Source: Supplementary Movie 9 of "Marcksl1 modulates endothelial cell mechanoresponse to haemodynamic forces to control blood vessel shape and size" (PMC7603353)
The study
The authors image blood vessels in living zebrafish embryos to ask how the actin cytoskeleton of endothelial cells relates to vessel shape and size under blood flow.

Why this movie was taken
To compare vessels in which actin polymerisation is inhibited with control vessels. The embryos are 2 days post-fertilisation, Tg(kdr-l:ras-mCherry), in which a membrane-targeted mCherry labels endothelial cell membranes; here the signal appears dark on a light background. The vessels studied are perfused intersegmental vessels (ISVs) of the trunk. Two panels: left, labelled DMSO (solvent control); right, labelled Lat. B (Latrunculin B, an inhibitor of actin polymerisation; 0.3 µg/ml in the paper). Magenta arrows are added by the authors. The printed clock runs from 00:10 to 03:05, about 5 min per frame if read as hours:minutes, which fits the treatment time in the paper but is inferred. The right panel is black in the last frame. Scale bars 10 µm.

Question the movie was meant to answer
Does short-term inhibition of actin polymerisation affect the endothelial membrane or the shape of perfused vessels, and if so how, when and where?

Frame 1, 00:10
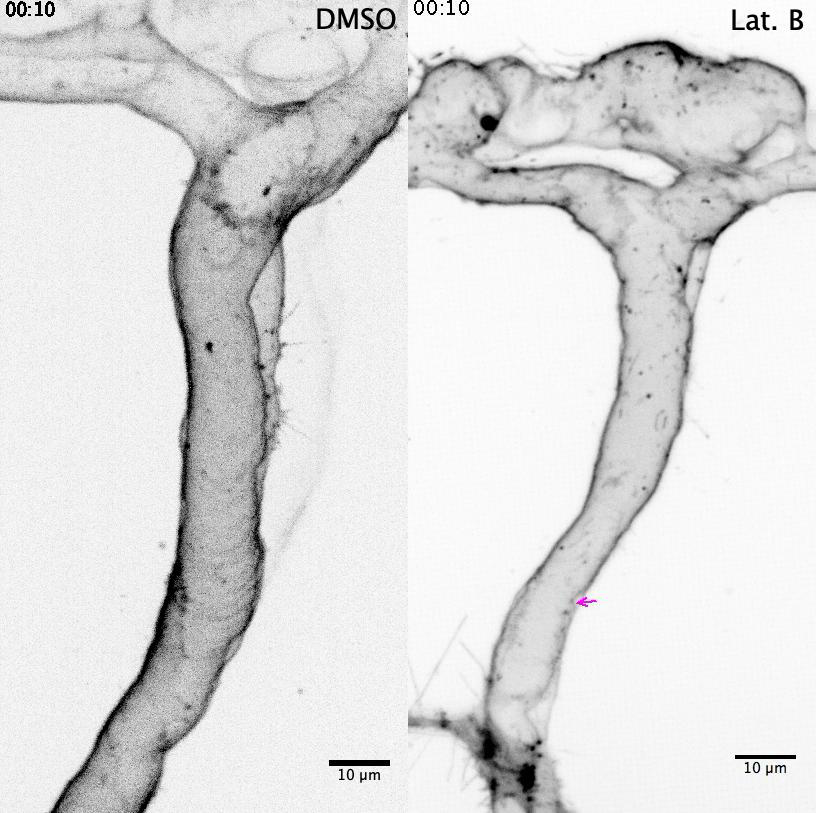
These intersegmental vessels carry blood along the trunk and join the dorsal longitudinal vessel above. Each is a tube of thin endothelial cells with one membrane face toward the blood and the other toward the surrounding tissue. Perfusion pressure pushes the wall outward. In other cells, an actin cortex beneath the membrane, together with junctions and matrix, resists such load and pulls back membrane that bulges. Latrunculin B sequesters actin monomers, so filaments that turn over are not replaced. The experiment asks whether the endothelial membrane and the tube keep their shape once that renewal is blocked.

At this early time both vessels are open tubes, roughly 9–13 µm wide, and ras-mCherry outlines continuous walls without obvious blebs. Beside the control tube the luminal and tissue-facing membranes part around a pale compartment, probably a thick endothelial cell body, and fine filopodia stand on its outer membrane. A smaller one is present at the dorsal end of the Latrunculin B vessel. Thin protrusions also persist there, mainly near the ventral end, so actin-based structures have not all collapsed. The wall at the authors' arrow is still nearly smooth. If the clock counts from drug addition, the inhibitor has probably not yet depleted the cortex enough to deform it. The two vessels already differ in width and curvature, so each is best judged against its own starting shape.

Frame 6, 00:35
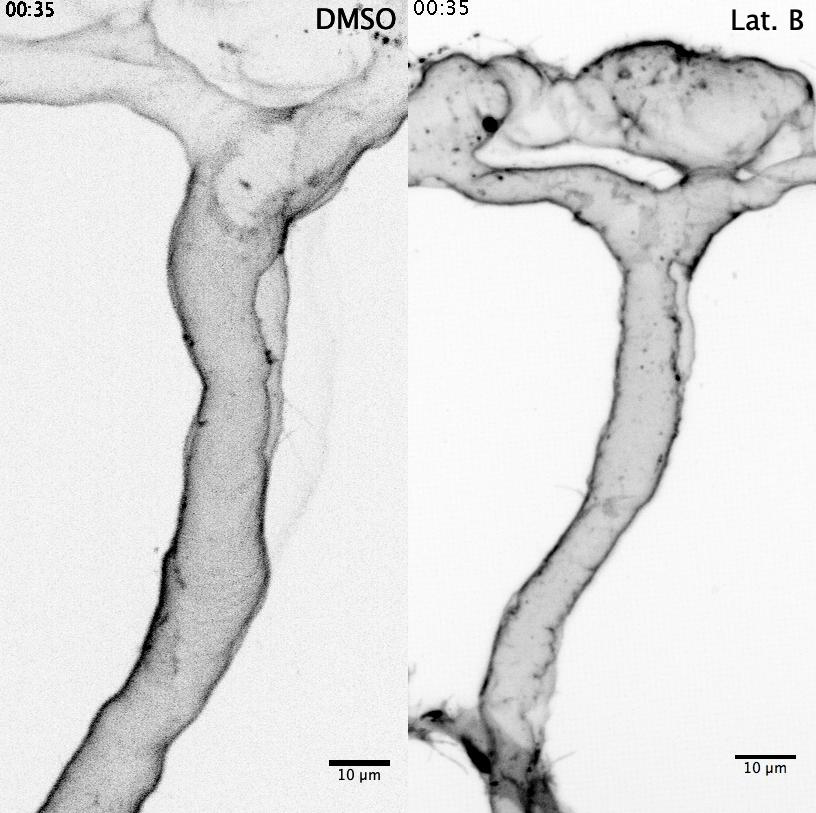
The Latrunculin B endothelium is losing its smooth membrane contour, probably because the cortex that keeps the membrane taut is no longer being renewed. A short spur already projects into the lumen at the stretch marked earlier by 00:15. From 00:25 to 00:35 more folds or spikes of ras-mCherry membrane line the ventral wall, with smaller irregularities further dorsally. The tube stays open and its lumen narrows by about 1 µm, so this is not the outward ballooning one would expect if pressure simply overcame a weak cortex. Dorsally the narrowing comes with a thicker wall: the pale compartment lengthens and its luminal membrane stands further in, as if a cell body occupied more of the wall. Slack membrane may also be buckling as the tube narrows, although a projected view cannot show which membrane face folds.

The long, straight filopodia at the ventral end become bent and branched and have mostly gone by 00:35, consistent with failing actin bundles. Some thin protrusions remain, so inhibition looks partial.

The control endothelium also changes shape, pinching at mid-vessel from about 12.5 to 10.4 µm while widening below, and shows fewer filopodia. Its luminal membrane beside the cell body undulates at 00:15 but smooths again by 00:20, so brief waviness alone is not a drug effect. Persistent, sharp inward folds distinguish the treated vessel better than calibre or filopodia loss.

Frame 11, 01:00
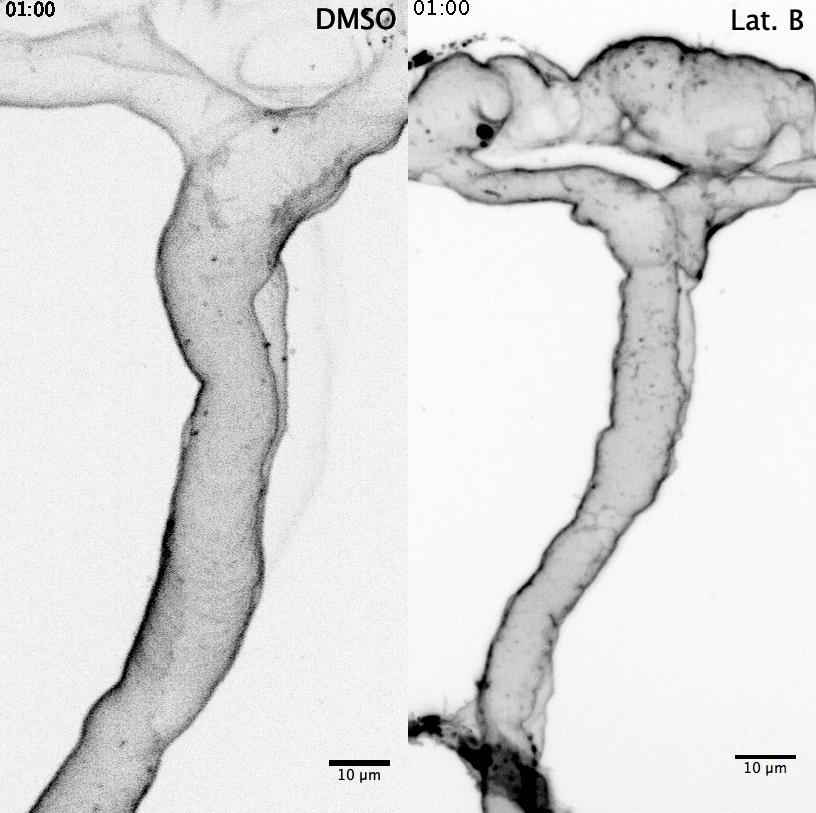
The Latrunculin B endothelium is now failing to keep its membrane smooth along much more of the tube, and small blebs begin on both of its faces. At 00:45 two low, faint bulges about 1 µm across rise from the tissue-facing side of the dorsal wall. On the opposite side the luminal membrane crumples and presses a small pocket into the pale compartment. All of these have flattened by 00:50, so they probably herniate and are pulled back within minutes. The pocket resembles the inverse blebs described in sprouting vessels, where blood pressure pushes locally weakened luminal membrane into the cell (PMC9944300).

Ventral folds are prominent around 00:45 but fewer by 01:00, while the dorsal half develops a scalloped outline with notches, and another faint bulge stands ventral to the compartment at 01:00. Probably the thinned cortex gives way patch by patch, and remaining actin, junctions or luminal pressure smooth some patches again.

The lumen stays open and does not clearly narrow further. Narrowing alone is therefore a weaker explanation for the buckling than I suggested earlier, and local loss of membrane support fits better. Short protrusions still come and go at the ventral end, so actin assembly is probably not fully blocked.

The control endothelium keeps its mid-vessel kink, broadens around it by 1–2 µm and loses its side filopodium, yet its wall stays smooth. Vessel-scale reshaping thus occurs without this fine membrane disorder.

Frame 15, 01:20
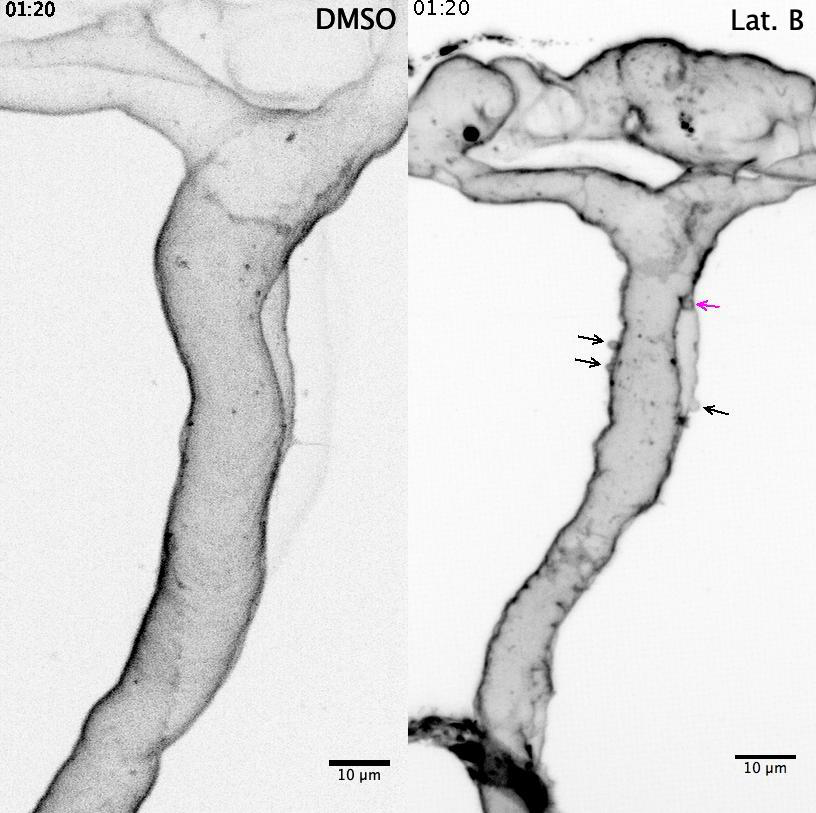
The Latrunculin B endothelium now blebs outward more clearly: rounded, faint membrane bulges about 1–2.5 µm across appear on the tissue-facing side, two by 01:05, one at the dorsal junction at 01:10, one at mid-vessel at 01:15 and three at 01:20. Few seem to last into the next frame at the same place, so each probably inflates and collapses within minutes. In other cells, blebs form where membrane detaches from the cortex or the cortex ruptures, and an actin cortex that reassembles under the bleb can contract to retract it (PMC3989058). Here a patchy cortex probably yields locally to pressure while residual polymerisation repairs it.

The luminal side is involved too. A small pocket indents the wall just dorsal to the bend at 01:05, and from 01:10 round, ring-like membrane profiles about 2–3 µm across cluster at mid-vessel, perhaps blebs seen face-on, though projection hides which face they come from. Ventral membrane spikes also return, yet the lumen stays open. The pointed flap at the dorsal junction retracts into a smoother funnel, so the cells can still reshape.

The control's kink softens as the tube there widens from about 13 to 15 µm, without blebs. Its cell body extends a new filopodium from its ventral end, consistent with intact actin assembly.

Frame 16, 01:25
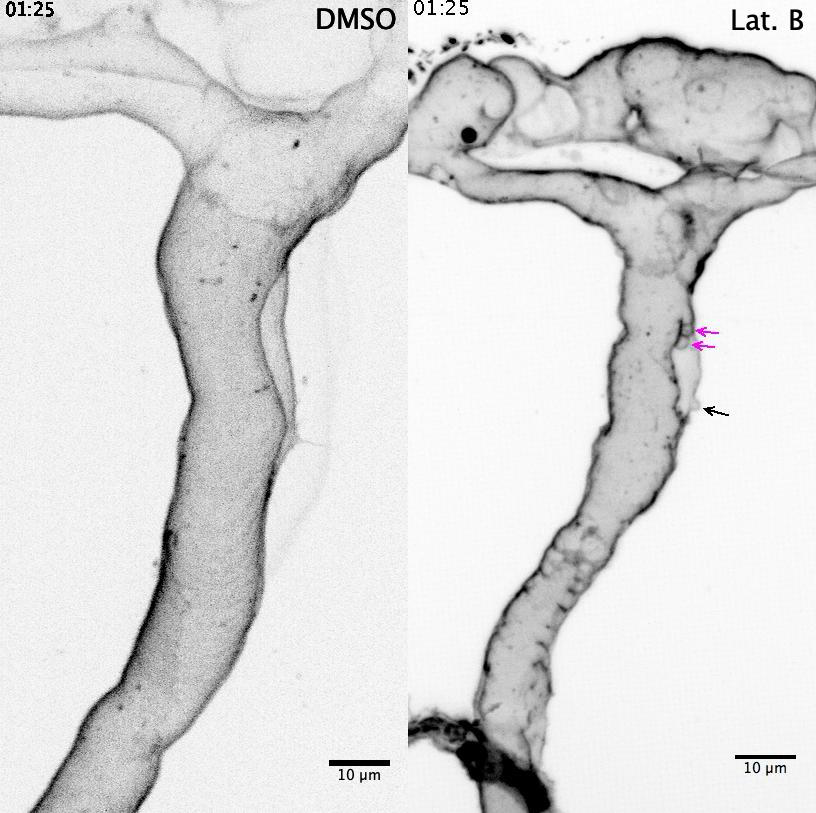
The Latrunculin B endothelium is now deforming more strongly on its luminal face as well as outward. The pale compartment beside the dorsal third of the tube lets the two faces be told apart. One small membrane-bounded pocket lay at its dorsal end at 01:20. By 01:25 two rounded pockets sit there, about 4–7 µm more ventrally, and the compartment is shorter and wider. Probably the luminal membrane is herniating into the cell, as in inverse blebs known from sprouting vessels, where blood pressure exceeds local cortical resistance. These pockets are larger than the one at 00:45, so the luminal side is probably losing more of its support.

On the opposite side the two tissue-facing blebs have gone, consistent with retraction, whereas the bleb over the compartment's ventral end persists or has re-formed. The round mid-vessel profiles become more sharply outlined, perhaps further blebs, though projection hides their direction. The lumen stays open despite a local notch.

The control endothelium remains smooth and keeps its side filopodium.

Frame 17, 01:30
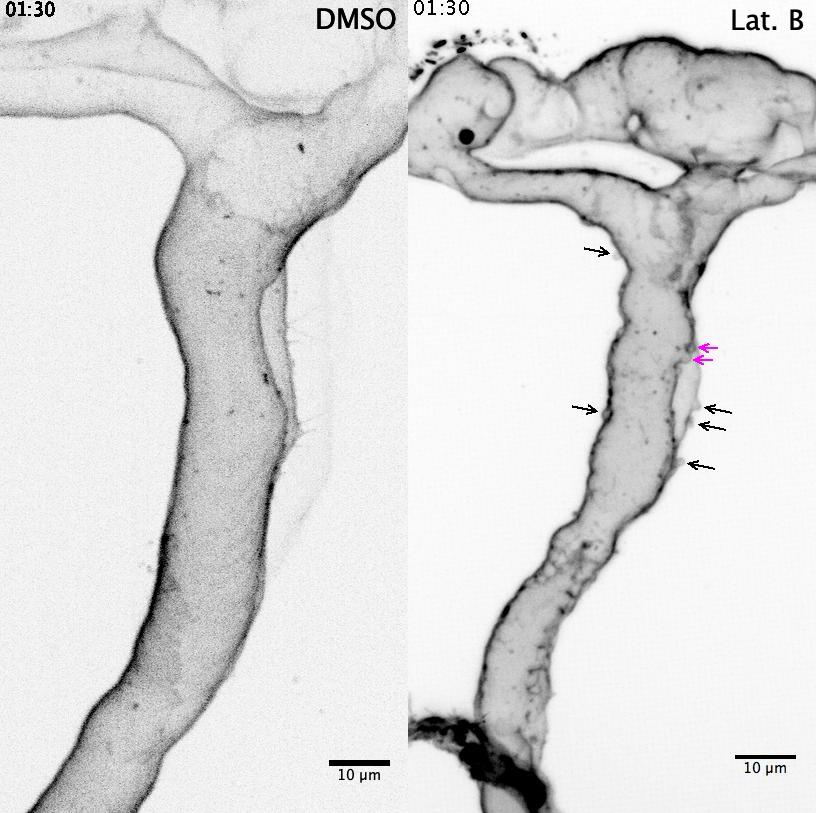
The Latrunculin B endothelium is blebbing at more sites at once, so cortical support is probably failing in scattered patches rather than at one weak spot. Small, faint tissue-facing bulges now number about five, against one clear bleb at 01:25. They lie near the dorsal junction, on the opposite wall, on the outer membrane of the pale compartment and just ventral to it. One on the compartment lies close to the earlier bleb and has either persisted or re-formed.

The luminal pockets have shrunk and lie about 2–3 µm further ventrally. Where they stood, the lumen now reaches almost to the outer wall, and the compartment is longer and slimmer. Pressure may have flattened the pockets into the wall and displaced cytoplasm ventrally, though new pockets could instead have replaced the old ones. Mid-vessel rounded profiles have also become more compact, so membrane deformation is still turning over.

The control's cell body sprouts several short filopodia from its outer membrane, while its main wall stays smooth and its kink softens further.

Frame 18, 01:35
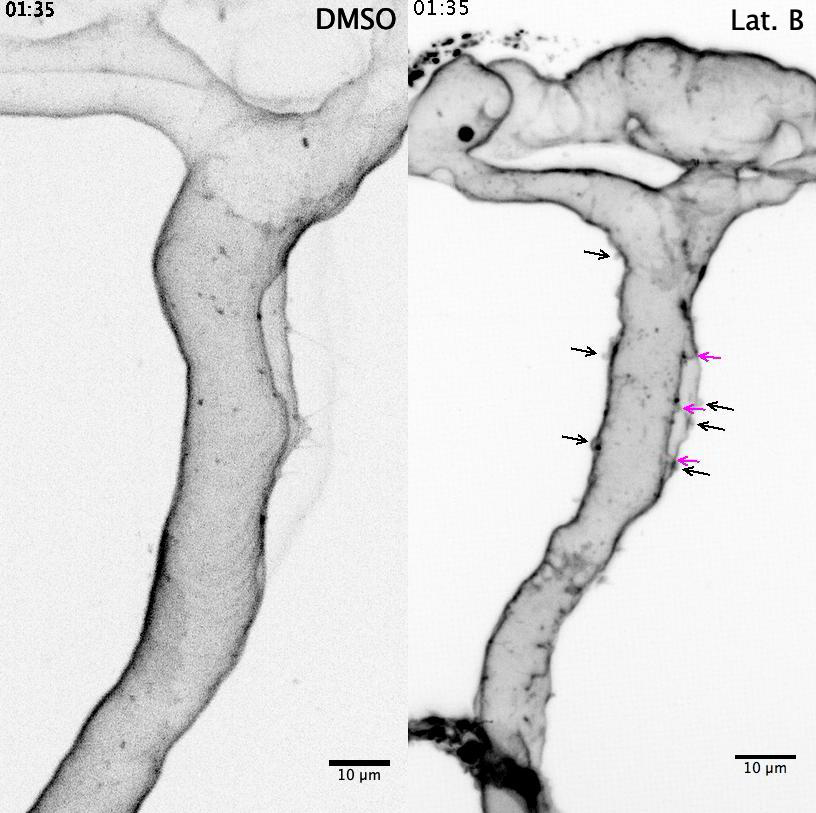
The Latrunculin B endothelium is pulling some of its luminal membrane back while new small deformations appear elsewhere, so the wall still has some restoring force. Over the dorsal part of the pale compartment, where the lumen had pushed almost to the outer wall, the luminal membrane now runs straighter and farther inward. The compartment is longer and slimmer, with small marked irregularities at its dorsal end, midway and at its ventral end. If pressure had flattened pockets into the wall, that was therefore reversible. Residual actomyosin probably retracts the membrane, though a local pressure drop or returning cytoplasm could do the same.

Tissue-facing blebs now number about six. Those at the dorsal junction and along the compartment lie close to their earlier positions, so some sites either hold blebs for at least 5 minutes or bleb repeatedly, consistent with lasting weak patches. Two more bulge from the opposite wall at new positions. Mid-vessel rounded profiles blur into a finer mesh.

The control's cell body extends a longer filopodium, and its main wall remains unblebbed.

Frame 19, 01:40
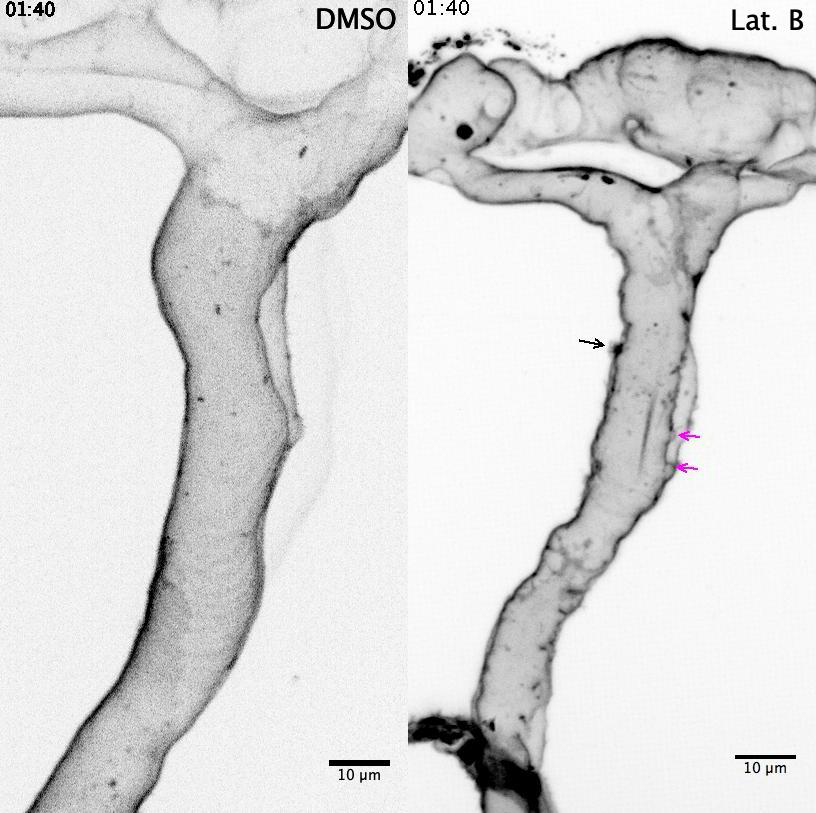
The Latrunculin B endothelium now has fewer tissue-facing blebs but is still deforming on its luminal side, so the two faces do not fail in step. Only one outer bleb is still clear, about where one stood at 01:35 and with dense ras-mCherry membrane at its base. The others have largely gone, probably pulled back by residual actomyosin.

Over the ventral part of the pale compartment, the luminal membrane bulges toward the outer membrane at two points, pinching a small pocket of cytoplasm between them. This fits pressure-driven inverse blebbing. The more ventral bulge persists or has re-formed, while the other lies about 4–5 µm ventral to the earlier one.

The opposite dorsal wall becomes more scalloped, with shallow lobes between notches, perhaps sagging between better-supported points. A new line about 13 µm long runs along the tube. It could be a membrane fold or junction, but a passing blood cell is also likely, because an oval profile appeared inside the lumen in a single frame at 00:45. The lumen stays open.

The control's cell body retracts its filopodia to a blunt tip, and its main wall stays smooth.

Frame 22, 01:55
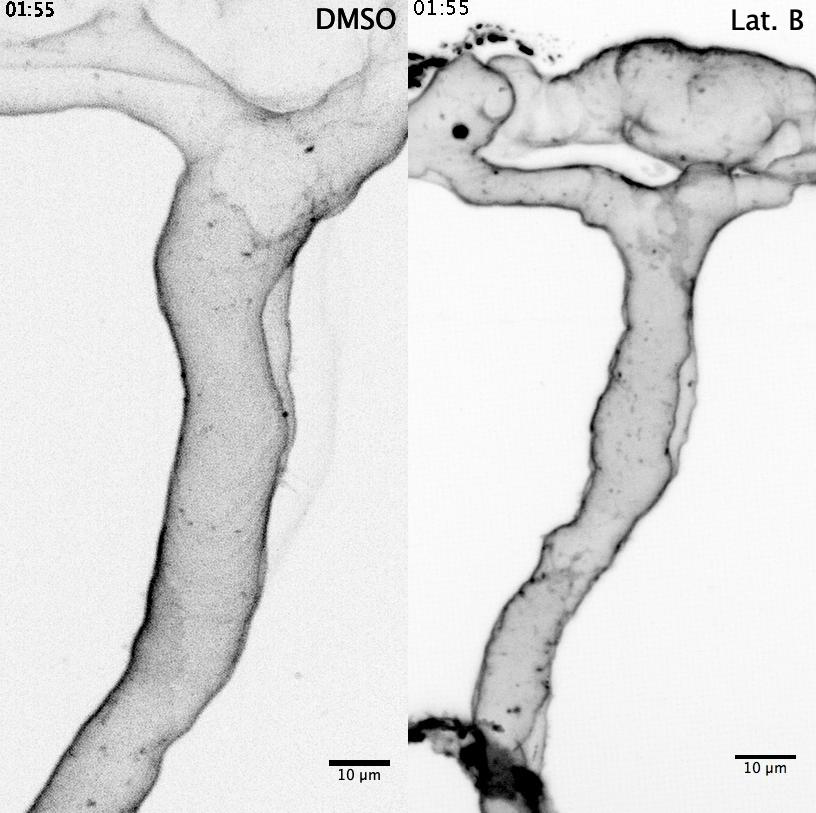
The Latrunculin B endothelium is partly recovering its membrane contour, so blebbing comes in bouts rather than building steadily. The tissue-facing bleb left at 01:40 is no longer distinct by 01:50, and the wall below the dorsal junction loses its fine scallops. On the pale compartment, luminal membrane still approaches the outer membrane at two marked sites at 01:45, one near each end. By 01:50 to 01:55 it has largely straightened, leaving a slim compartment. Residual actomyosin probably retracts these herniations, although a drop in luminal pressure could also relax them.

Recovery is incomplete: broader lobes and notches persist further ventrally, a sharp shoulder remains at mid-vessel, and small folds still line the ventral wall. Beside the compartment the lumen has widened by about 1–1.5 µm since 01:40, while the ventral tube changes little. The membrane thus smooths while the tube widens, so fine membrane support and tube width are separable. The long line is gone by 01:45, making a stable junction unlikely.

The control tube has also widened, to about 17 µm below the kink from 13 µm at 01:00, so widening needs no drug. Its cell body reaches further ventrally along the wall and carries short filopodia again by 01:55, while its main wall stays unblebbed.

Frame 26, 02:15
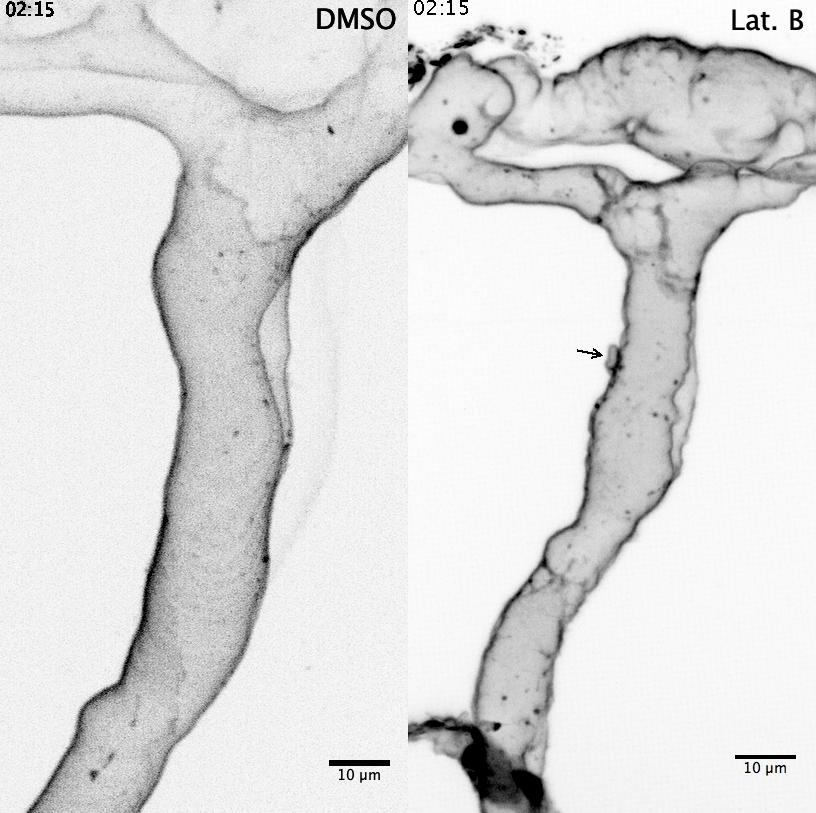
The Latrunculin B endothelium enters a new bout of deformation after its partial recovery, now with larger membrane rearrangements at the dorsal junction. A pale rounded outline already stands there at 02:00. Ras-mCherry membrane then gathers into dense folds by 02:05 to 02:10, and encloses rounded pale profiles about 4–7 µm across by 02:15. From 02:05 a flat, darker, sharp-edged patch also lies across one side of the vessel neck. Slack membrane may gather and be inflated by pressure where cortical support is uneven. Overlapping cell edges moving in projection explain the patch better and could also outline pale areas: a rounded pale area with dense borders already lay at the control's junction at 00:10. A larger rounded lobe also swells at mid-vessel.

Tissue-facing blebs return. One on the pale compartment appears at 02:10 and is gone by 02:15, while another starts on the opposite wall at 02:10 and elongates to about 4 µm by 02:15, with dense membrane at its base. Bleb lifetimes thus vary, as uneven residual actin repair would predict. The tube stays open, and a second thin streak crosses its lumen only at 02:10, again probably a passing blood cell.

The control develops a broad, smooth ventral shoulder from about 02:00, while its side filopodia come and go without blebbing.

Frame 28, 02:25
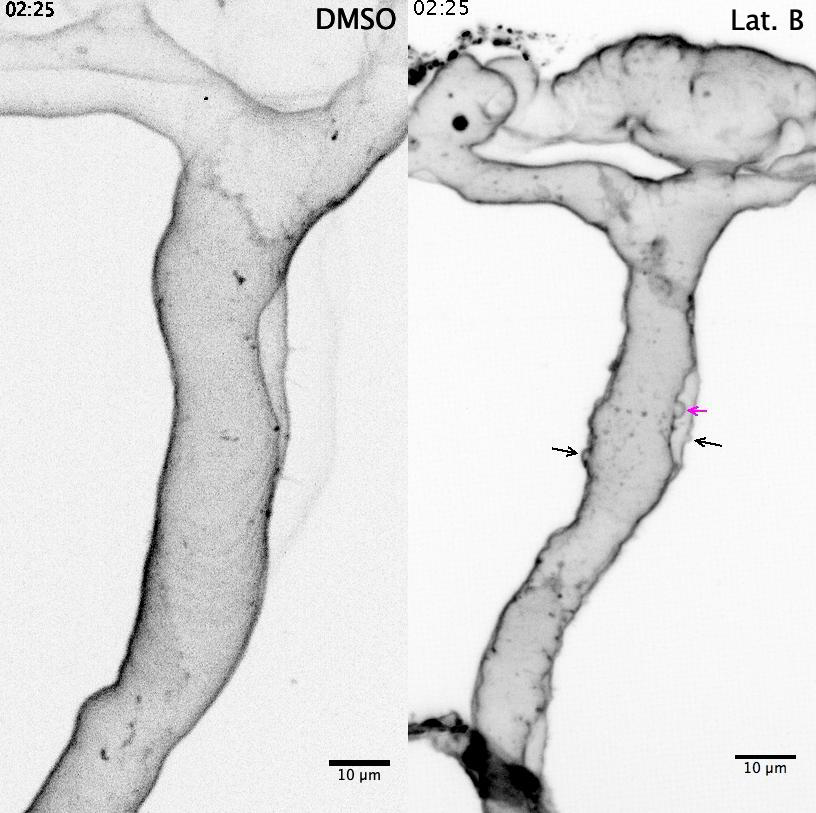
The Latrunculin B endothelium is pulling in its largest deformations while smaller ones start elsewhere, so it can still restore its membrane. The pale profiles at the dorsal junction shrink by 02:20 and lose their closed outline by 02:25, leaving flat, dense ras-mCherry patches. The mid-vessel lobe breaks up into smaller rounded profiles by 02:20 and subsides by 02:25. Such fast change could mean deflating membrane pockets, or overlapping cell edges sliding past one another.

The elongated tissue-facing bleb collapses into a dense clump by 02:20, then a small stub. Membrane probably crumples as residual actomyosin retracts it, and flattens or is taken up more slowly.

By 02:25 the luminal membrane, fairly smooth at 02:20, pushes a rounded bulge about 2–3 µm across into the pale compartment, as expected of an inverse bleb. Small outward blebs appear on the compartment's outer membrane and the opposite wall. Endothelium can thus yield on both faces at once, within a few micrometres.

The control's cell body sprouts fine filopodia by 02:25 and its main wall stays smooth.

